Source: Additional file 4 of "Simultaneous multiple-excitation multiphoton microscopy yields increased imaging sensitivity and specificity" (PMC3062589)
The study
The authors build a two-photon microscope that uses two independently controlled infrared lasers at once, one tuned for a green and one for a red fluorophore, and compare it with two-photon imaging at a single intermediate wavelength and with confocal imaging, in fixed cells and living tissue.

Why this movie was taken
It is the live-tissue test of the two-laser system (920 nm and 1015 nm together). It shows a living 250-µm acute slice of mouse (ICR) cortex, cut at embryonic day 17. Cells were labelled by two in utero electroporations a day apart: hrGFP (green) at E14 and DsRedII (red) at E15, intended to give two separate groups of cells, each with one colour; yellow would suggest signal bleed-through. Single panel, 20x water objective, 37°C. Z-stacks were taken every 10 min for a stated 12 h; the file has 84 frames, more than that implies, so the exact time per frame is uncertain. No clock or scale bar is visible; scale not given.

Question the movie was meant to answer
How do the green and red cells behave over hours of imaging, and how well can the two colours be told apart?

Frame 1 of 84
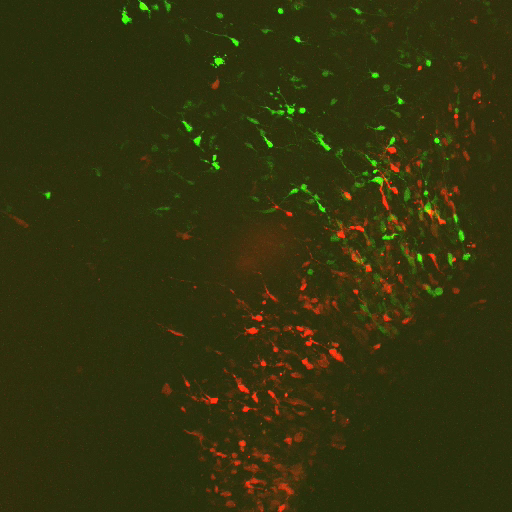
In this slice of embryonic cortex, radial glia lining the ventricle divide to produce neurons, which move outward toward the pia. From other work, newborn neurons typically pause as multipolar cells in the subventricular and intermediate zones, then become bipolar and climb along radial glial fibres behind a leading process, with microtubules and dynein drawing the nucleus forward. Electroporation delivers plasmid to progenitors at the ventricular surface, so hrGFP should mark cells descended from those transfected at E14 and DsRedII those transfected a day later. The movie asks whether both cohorts can be followed separately as they migrate.

Many cells already look like migrating neurons: elongated somata carry a thin process, often pointing the same way, probably toward the pia. Scattered hrGFP cells lie farther along that direction, consistent with a day's head start, while DsRedII cells crowd a band probably nearer the ventricle, many short or irregular and perhaps still multipolar. The cohorts intermingle in one region but are also offset along the cortex, so the two electroporations probably hit partly different patches. Most cells carry one reporter; the few mixed-signal spots could be overlapping cells, co-transfection or bleed-through. One hrGFP cell ringed by fragments may be dying. Movement itself cannot be judged yet.

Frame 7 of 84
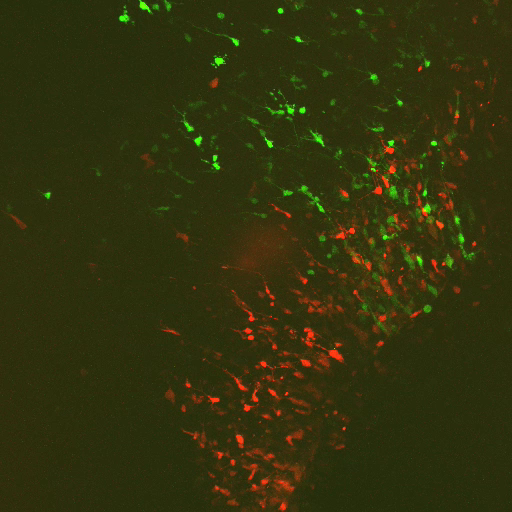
Within about an hour at the stated interval, the two cohorts are remodelling processes more than advancing together. In the DsRedII band, one neuron has extended a long, bent process toward the presumed pia, and a neighbour's process has become longer and more continuous. This fits leading processes exploring ahead while somata lag, as in saltatory migration elsewhere. In the mixed zone, one DsRedII cell has changed from elongated to a rounder soma with several fine processes, probably multipolar exploration.

An hrGFP cell nearby shifted gradually away from the presumed pia, crossing this DsRedII cell. The mixed signal appeared as they overlapped and vanished once they separated, so here it reflects overlap rather than co-expression. A round hrGFP cell slid mainly along the inner tissue edge, and a second round one moved about a soma length toward the presumed pia; neither shows a process, so loosened, dying or engulfed cells fit better than migrating neurons, and no division is seen. Most outlying hrGFP cells, including the one ringed by fragments, barely moved.

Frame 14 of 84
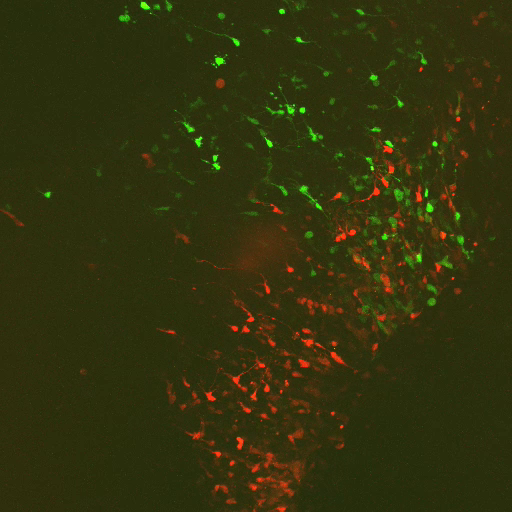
Over roughly another hour at the stated interval, some DsRedII cells begin to follow their leading processes, but as individuals. The neuron with the long, bent process has pushed its tip well farther toward the presumed pia while its soma advanced only slightly; actin-driven tip growth probably precedes microtubule-based nuclear pulling, though neither is visible here. A nearby cell has instead carried its soma forward gradually. In the mixed zone, another has built a longer, thicker pia-directed process, perhaps becoming bipolar. Not all cells are polarizing: one in the lower DsRedII band now spreads several branches, consistent with multipolar exploration.

An isolated DsRedII cell among the outlying hrGFP cells was elongated until near the end of the interval, then became a smooth sphere within about 20 min. Its signal did not fall, so rounding for mitosis is a real possibility beside stress or process withdrawal. The round hrGFP cell at the inner edge drifts back and forth without dividing, as a loosened cell would. Mixed-signal spots again resolve into separate cells, supporting overlap over co-expression.

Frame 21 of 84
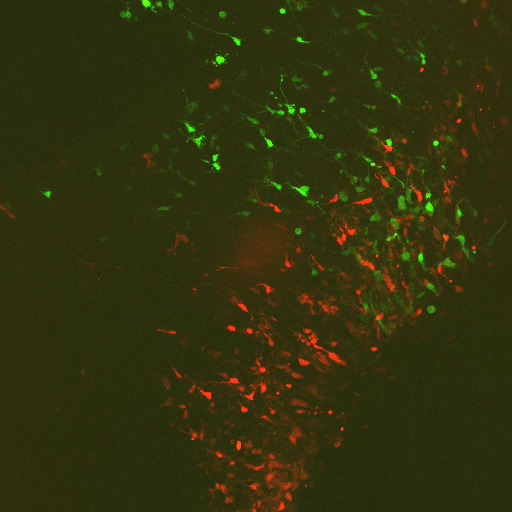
The isolated DsRedII cell that had rounded up among the outlying hrGFP cells has divided. At the start of the interval its single sphere became two touching round bodies of similar size; the pair then pressed together, overlapped and spread into a curved shape, without loss of total DsRedII signal. That sequence fits cytokinesis far better than breakdown. Neocortical basal progenitors are known to divide away from the ventricle (PMC3234181), so this may be one that had travelled outward, though nothing here marks cell type.

The DsRedII neuron in the mixed zone that had grown a thick process is carrying its cell body into it. The process lengthened first while the soma stayed put; then the soma moved about one length in roughly 40 min and became a spindle with a shorter process ahead. This fits saltatory nucleokinesis, probably driven by dynein and myosin.

In the lower DsRedII band, the branched cell has lost its spread branches and stretched toward the presumed pia, probably a multipolar-to-bipolar transition. The long bent process has pulled back and redirected its tip, so tip extension does not commit a cell to move.

Most outlying hrGFP cells hold position, but a second one has become surrounded by small spots and spikes; blebbing and fine branching both fit.

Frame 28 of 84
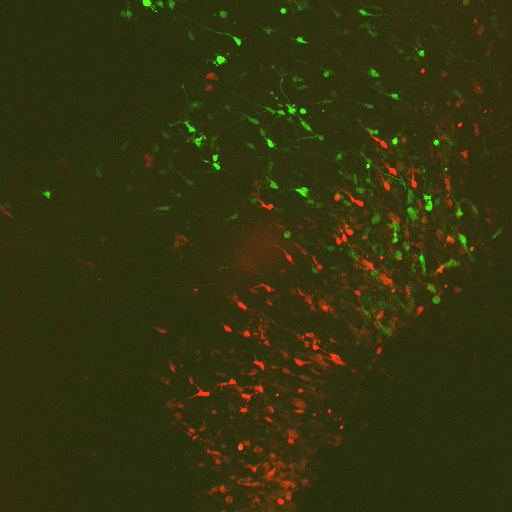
In the mixed zone, DsRedII neurons are steering as well as advancing. The spindle-shaped cell finished its forward move by gathering up its soma and withdrawing the old process, then grew a new process at a different angle while creeping on. This fits pausing and re-choosing a direction between nuclear jumps, probably by stabilising one growing branch over another. Another cell closer to the presumed pia bent its process sharply while its soma crept forward, whereas a third, deeper in the mixed zone, advanced behind a long, straight process.

Along the border with the DsRedII band, two neighbouring short-process cells have grown clear pia-directed processes, probably further multipolar-to-bipolar transitions. In the lower band, a long process has instead shortened, so polarity remains reversible.

Most outlying hrGFP cells hold position while remodelling processes, but one is migrating: it slimmed into a spindle and moved about one soma length toward the presumed pia. The two daughters of the divided DsRedII cell, joined in a ring-like pair until late in the interval, have now separated, and both stay bright, which argues against fragmentation.

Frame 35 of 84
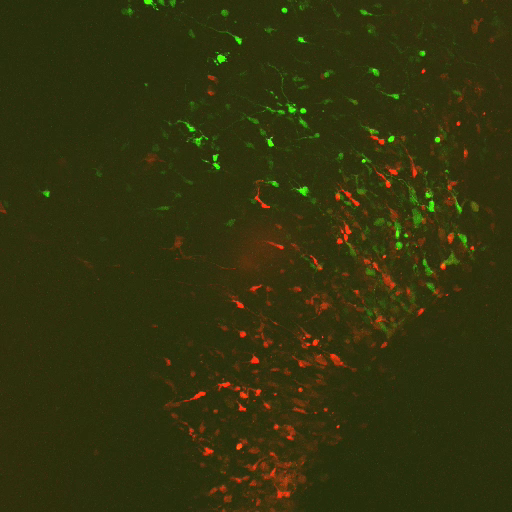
The mixed zone keeps moving cell by cell. One DsRedII neuron nearer the presumed pia has advanced its soma while its leading process swung to a shallower angle, so steering and displacement can occur together. Its neighbour with the sharply bent process has stretched its soma into the process base, probably preparing for nuclear entry. In the lower DsRedII band, a branched cell now has one thick process, probably a growing bipolar axis, while another cell has withdrawn its process into a compact triangular soma.

The round hrGFP cell at the inner tissue edge drifted outward, faded and vanished within about 20 min, which favours a loosened or dying cell over a dividing progenitor. A second round hrGFP cell, near the advancing neuron, disappeared abruptly at almost the same time; lysis, detachment or loss from the imaged volume all fit.

Most outlying hrGFP cells still hold position. The two daughters of the divided DsRedII cell move apart and become nearly equal in size and signal, as expected after a symmetric division.

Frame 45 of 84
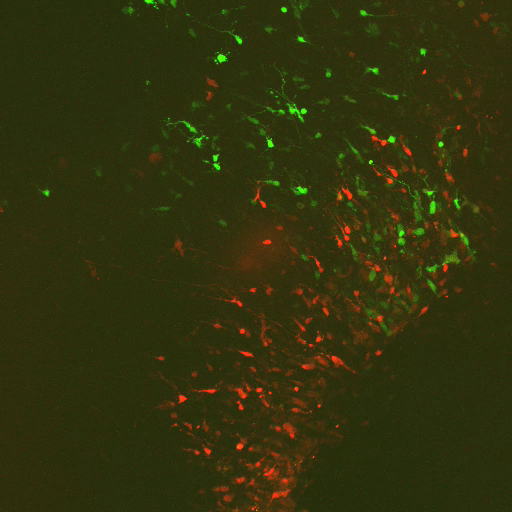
Nuclear advance is now common in the DsRedII cohort, but it still leaves individual neurons in different states. In the lower band, the cell with the thick pia-directed process has moved its soma gradually along it and shortened into a triangular cell. Its compact triangular neighbour has become a spindle and shifted toward the presumed pia, so withdrawing a process was a pause rather than an exit from migration. Ahead of the mixed zone, another neuron drew its soma into its straight process, then stayed a short oval with no visible process. That probably marks a rest before a new leading process grows, though a process leaving the imaged volume would look similar.

The neuron with the sharply bent process has thickened at the bend, but its soma remains behind, so the nuclear entry I predicted has not followed.

In the mixed zone, an hrGFP cell near the inner edge swung from upright to sideways, showing that this cohort also reorients. Most outlying hrGFP cells remain in place, but the spindle-shaped one advanced about another soma length and came up against a cluster of stationary hrGFP cells.

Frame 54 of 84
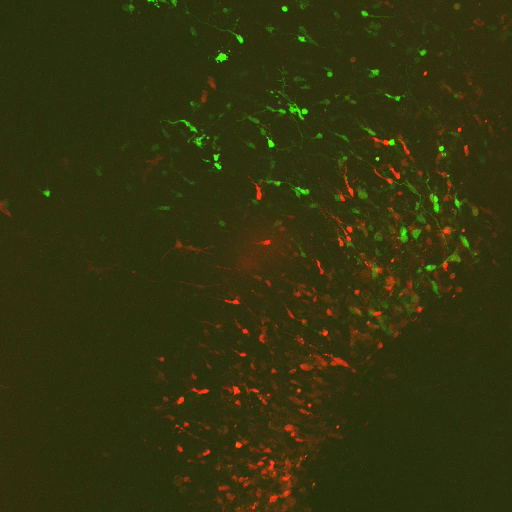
The neuron with the sharply bent process has now completed the nuclear entry that was missing earlier. Its soma first stretched into the thickened bend as the process straightened, then gathered farther toward the presumed pia with only a short process ahead. Swelling of the leading process ahead of the soma is known from other migrating neurons, where the centrosome enters it first (PMC7490296); dynein pulling probably contributes, while the place where myosin contracts differs between cell types.

The short oval DsRedII neuron ahead of the mixed zone has grown a thin pia-directed process while its soma stayed put, supporting a rest between jumps. In the mixed zone, another DsRedII cell lengthened its leading process with little somal displacement, so it may be preparing a later advance. In the lower band, the triangular cell has instead rounded into an oval, and its spindle-shaped neighbour has barely advanced.

A DsRedII spindle at the inner edge shortened only in the last frames of the interval; process withdrawal or the start of rounding could explain this, and no division is seen. Most outlying hrGFP cells hold position, and the one that had been migrating has stopped beside the hrGFP cluster.

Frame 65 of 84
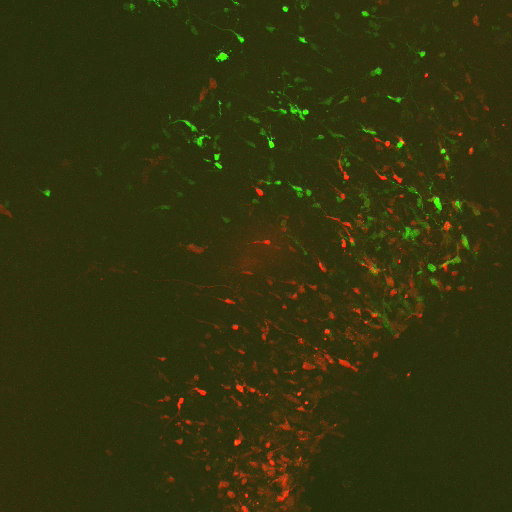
DsRedII neurons keep alternating between advance and withdrawal. In the mixed zone, a neuron with a long pia-directed process carried its elongated soma into the process early in the interval. It then slowed as a shorter cell with its process still ahead, which fits a nuclear jump followed by a pause. The short oval neuron ahead keeps its thin process but has not moved, so growing one does not trigger immediate nuclear entry. The inner-edge spindle stretched out again without dividing, so its shortening was brief.

Nearer the presumed pia, an isolated DsRedII neuron withdrew its process and became oval without advancing. Farther out, a branched DsRedII cell condensed into a thick, unbranched body; repolarisation, stress or processes leaving the imaged volume could explain this.

Among the outlying hrGFP cells, somata mostly hold position while processes change in both directions. One cell's long branched process has become faint and beaded, suggesting degeneration or retraction, while beside the second fragment-ringed cell a thin new process lengthens toward open tissue. The two daughters of the divided DsRedII cell persist, the inner one now elongated.

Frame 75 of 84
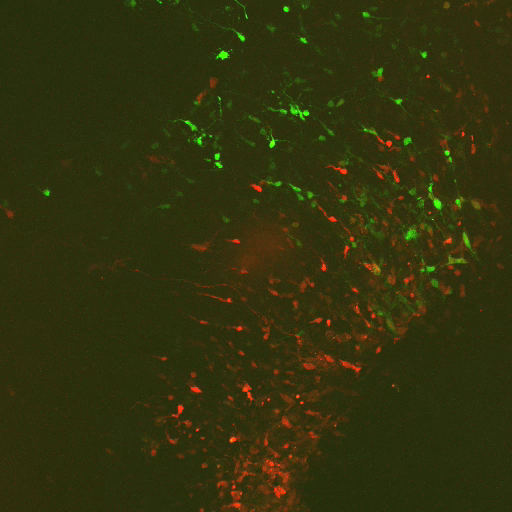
The resting DsRedII neuron ahead of the mixed zone finally moves. It held still early in the interval, then its soma advanced several cell lengths toward the presumed pia and slowed with a shorter process ahead. That completes a rest, process growth and nuclear advance sequence, so its thin process probably guided a later advance without triggering it.

Other DsRedII neurons are at different steps. One higher in the mixed zone shifted its soma into its process, while a neighbour swapped an upright process for a sideways one, probably steering. In the lower band, a round cell grew a pia-directed process while staying put, and another became ragged, fitting either branching or stress.

hrGFP somata in the mixed zone also sprouted angular processes, but most outlying hrGFP cells stayed in place. One hrGFP-DsRedII overlap separated into two cells. Another mixed-signal body persisted throughout, so co-expression or stacked cells remain possible there.

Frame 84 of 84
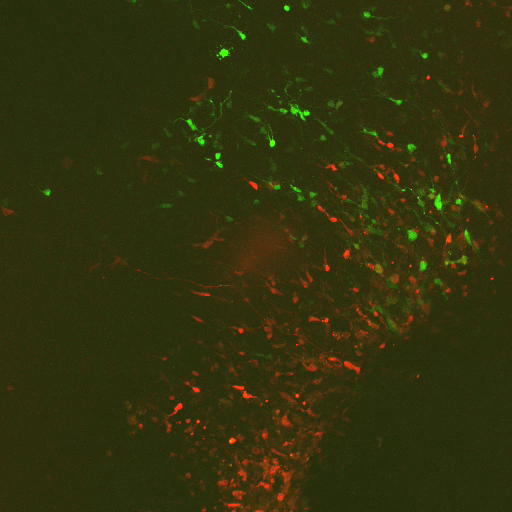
A DsRedII neuron nearer the presumed pia has carried its soma about two cell lengths into its leading process, leaving a thin trailing process behind. It elongated as it advanced, fitting nuclear translocation probably driven by dynein and myosin. A neighbour rounded as its process shortened, again showing withdrawal beside advance.

Ahead of the mixed zone, the neuron that had finally moved dimmed over several frames and vanished; leaving the imaged volume or dying both fit. Behind it, irregular DsRedII cells became spindles, probably polarising. The ragged lower-band cell resolved into two elongated bodies, making stress less likely.

Among the outlying hrGFP cells, the thin new process beside the second fragment-ringed cell forked and turned its tip, so it was still exploring. The separate arbor that had looked beaded again carries continuous branches, so that beading need not have meant irreversible degeneration. Most hrGFP somata there still hold position. In the mixed zone, a mixed-signal body partly resolved into a DsRedII cell beside a rounder body that stays mixed; overlap explains part of it, but co-expression remains possible. Most cells are still separable by reporter at the end.

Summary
In embryonic cortex, neurons born near the ventricle migrate toward the pia. Each extends a leading process, which other work shows is followed by its nucleus, drawn in by microtubule and actomyosin motors. Here hrGFP and DsRedII tracked cells transfected a day apart, and the cells moved individually, in steps. Over roughly the first 2 h (frames 1–14), DsRedII cells mainly extended and redirected processes. By about 3 h (frame 21), one soma was moving into its process, a branched cell had become elongated, and an isolated DsRedII cell far from the ventricle had rounded up and divided (frames 13–15); its daughters separated by frame 28. From about 4 to 8 h (frames 28–54), cells steered, paused and advanced, and several withdrew processes. Between about 8 and 12–13 h (frames 54–84), further somata advanced toward the presumed pia. Most outlying hrGFP cells stayed in place and reshaped their processes, but one migrated about four soma lengths before stopping (frames 1–43). A few cells vanished; death and exit from the imaged volume could not be separated. The frames are unevenly spaced: little changes at every seventh step, which fits twelve hourly runs of seven images a few minutes apart and brings 84 frames close to the stated 12 h. Pial direction is inferred.

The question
The reporters can be followed separately: most cells carry one signal in frames 1 and 84, and many mixed spots split into independently moving cells (frames 7, 14, 75). At equal cutoffs, both signals share about 2–5% of the labelled area here, against 11–21% in the study's single-wavelength (970 nm) movie. That slice is more densely labelled, so the lasers alone cannot be credited. Some mixed bodies persist, including a branched cell near the inner margin from frame 14 to 84; brighter hrGFP cells show a lower share of DsRedII signal, so co-expression or stacking is likelier there than bleed-through. DsRedII neurons advance in steps (frames 21, 54, 75, 84), whereas most outlying hrGFP somata are stationary. This difference follows place more than reporter: over 14 frames, outlying hrGFP cells kept about 76% of their labelled area in place, but in the mixed zone hrGFP and DsRedII cells kept about 46% and 45%. It therefore cannot be assigned to birth date.

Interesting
Process growth and somal advance are separable. One DsRedII neuron kept its soma still for about 4 h (frames 41–67), regrew a process by frame 54, and only then advanced three to four soma lengths. A separate signal may license nuclear entry. I am fairly confident of the sequence, but not of the cause. Imaging labelled nuclei, centrosomes and calcium, then inhibiting dynein or myosin, would test it.

A DsRedII cell divided among the outlying hrGFP cells. It could be a basal progenitor dividing away from the ventricle, or a glial precursor. I am confident of the division, not of the identity. Tbr2 and Olig2 staining of the daughters would help.

Outlying hrGFP somata stay put while their processes change, including one that grew and forked (frames 57–84). They may have reached their layer, or paused as multipolar cells. Layer and maturation markers, plus swapping the reporters between days, would help.

Two hrGFP cells ringed by fragments stay bright to frame 84, one from frame 1 and one from about frame 17, so death is not established. Stalled degeneration, fine branching or a phagocyte that ingested hrGFP all fit. Caspase and membrane-integrity reporters with Iba1 staining would distinguish them.

